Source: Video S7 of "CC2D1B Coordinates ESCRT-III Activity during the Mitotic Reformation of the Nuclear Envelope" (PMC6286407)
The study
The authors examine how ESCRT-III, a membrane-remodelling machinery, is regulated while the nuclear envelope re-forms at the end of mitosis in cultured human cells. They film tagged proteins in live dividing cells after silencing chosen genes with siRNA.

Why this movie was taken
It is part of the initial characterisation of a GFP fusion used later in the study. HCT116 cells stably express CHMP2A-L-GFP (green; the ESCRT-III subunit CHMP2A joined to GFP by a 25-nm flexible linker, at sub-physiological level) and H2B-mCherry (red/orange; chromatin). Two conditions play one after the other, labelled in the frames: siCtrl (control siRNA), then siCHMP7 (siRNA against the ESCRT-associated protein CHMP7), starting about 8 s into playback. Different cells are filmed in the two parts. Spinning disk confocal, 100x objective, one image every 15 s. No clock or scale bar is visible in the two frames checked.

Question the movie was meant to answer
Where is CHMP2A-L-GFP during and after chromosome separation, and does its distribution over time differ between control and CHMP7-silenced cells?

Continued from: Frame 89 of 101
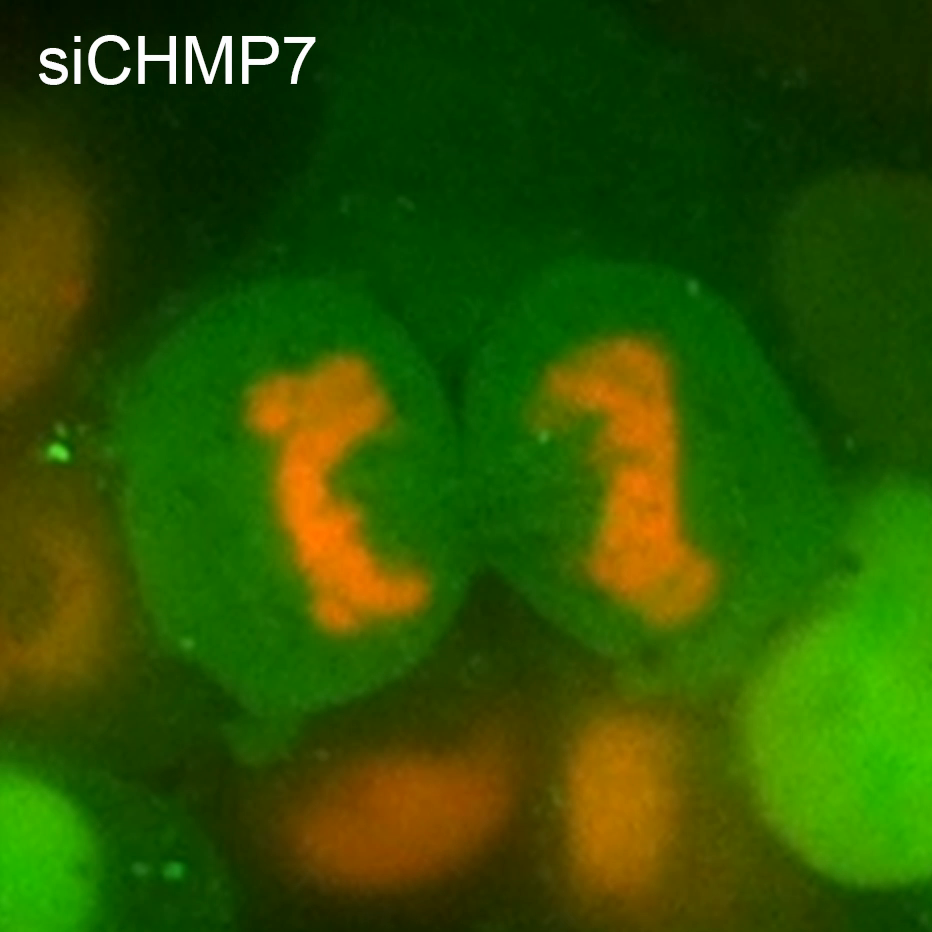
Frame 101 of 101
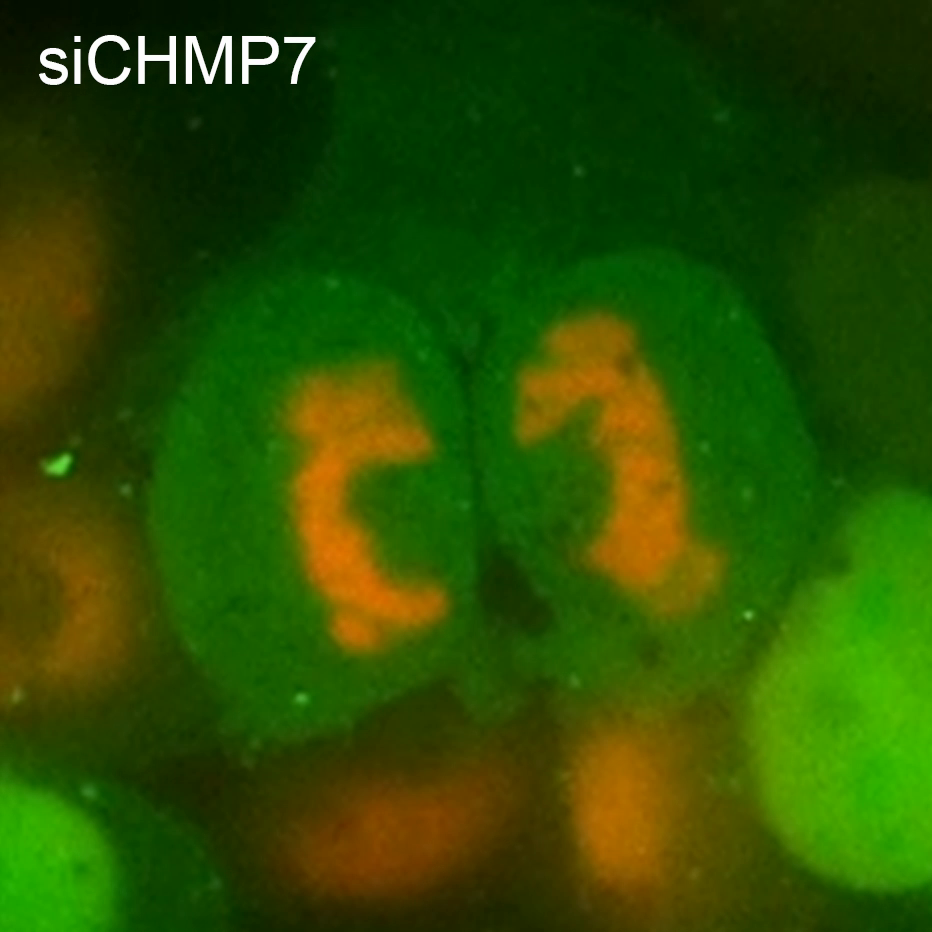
The CHMP7 siRNA-treated cell closes its furrow and its daughters press together, without a visible CHMP2A-L-GFP pulse. A thin dark boundary replaces the broad cytoplasmic bridge in this plane, and the chromatin plates move about a tenth closer. Abscission cannot be judged and no midbody enrichment appears. The spot beside one plate disappears within about a minute without spreading, so it was not the start of recruitment.

By this elapsed time, nearly 13 min, the control had completed its pulse. This cell is also about 5 min past the matching furrow stage, long enough for most of the control's pulse to have come and gone. CHMP2A-L-GFP remains abundant in the cytoplasm, so the defect is probably in recruitment rather than supply. This supports CHMP7 acting upstream, as in HeLa cells, where CHMP7 depletion prevents CHMP2A enrichment at the re-forming envelope [PMC5069351]. One cell per condition, and the brighter background, leave much weaker or later recruitment possible.

A large outer bleb swells and then retracts, while new protrusions spread beside the cleft, perhaps as the cortex relaxes and the daughters begin to re-adhere. Chromatin broadens slightly but stays strongly curved. It is less rounded than the rounder control daughter at the end of its recording, but the control's plates were about as irregular at the matching furrow stage, so this is not a clear CHMP7 effect; envelope sealing is not measured.

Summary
As human cells leave mitosis, ER-derived membranes enclose each chromatin mass, and other work shows that ESCRT-III helps to close the remaining holes around spindle microtubules. In the control HCT116 cell, CHMP2A-L-GFP stayed diffuse through anaphase and early furrowing. At about 4.5 min after the first frame it formed lasting foci on both sister chromatin plates almost together, on the pole-facing surfaces first, and by 6.5 min these were beaded lines over the central pole-facing and midzone-facing surfaces. The foci dispersed over the next few minutes and were gone by about 11–12 min, a pulse of about 6.5 min, probably through VPS4-driven disassembly. Chromatin then swelled, and one daughter's rounded up clearly.

In the CHMP7 siRNA-treated cell, chromosomes also separated and compacted. Its furrow began at about 4 min, some 2 min later than in the control, which was already further into anaphase when filming began, and then deepened at a broadly similar pace. It had closed in this plane by 12.75 min, but CHMP2A-L-GFP formed no sustained foci on chromatin. Neither cell showed midbody enrichment, and abscission was not recorded.

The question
The movie answers this clearly for the two cells shown, but only partly in general. In the control, CHMP2A-L-GFP is cytoplasmic during chromosome separation (frames 1–14), gathers transiently on re-forming envelopes (frame 27), then leaves (frames 40–49). In the CHMP7 siRNA-treated cell it stays diffuse (frames 50–101). The part after about frame 80 is the most informative, because the furrow has reached and then passed the stage at which the control formed foci, and about 5 min of filming remain, so later division alone is an unlikely explanation. This supports CHMP7 acting upstream of CHMP2A, as found for endogenous CHMP2A in HeLa cells [PMC5069351]. Foci half as bright as the control's should still be visible above this cell's brighter cytoplasm. With one cell per condition and no knockdown measurement here, much weaker or later recruitment remains possible.

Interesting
1. CHMP2A-L-GFP clears site by site. Both plates fill on the pole-facing side first, but only one empties in that order; on the other a pole-facing focus near the plate's end is among the last to go. Local microtubule removal or hole geometry may set each lifetime. I am moderately sure of the order in this cell and plane. Tracking foci in 3D with labelled microtubules and membrane, with and without spastin, would test this.

2. The CHMP7 siRNA-treated daughters end with strongly curved chromatin (frame 101). Persistent microtubules or leaky envelopes could limit expansion, but the control's plates were about as irregular at the matching furrow stage, and only one control daughter later became clearly rounder, so I have low confidence that this is a CHMP7 effect. Longer, stage-matched measurements of nuclear shape and import, with siRNA-resistant CHMP7 rescue, would settle it.

3. CHMP2A-L-GFP appears concentrated in some interphase neighbours' nuclei, which contain a dark, nucleolus-like hole (frames 50–101). It could enter nuclei after division, or the signal could be cleaved GFP. I am fairly sure of the location, not the cause. Immunoblotting, endogenous CHMP2A staining and export inhibition would help.

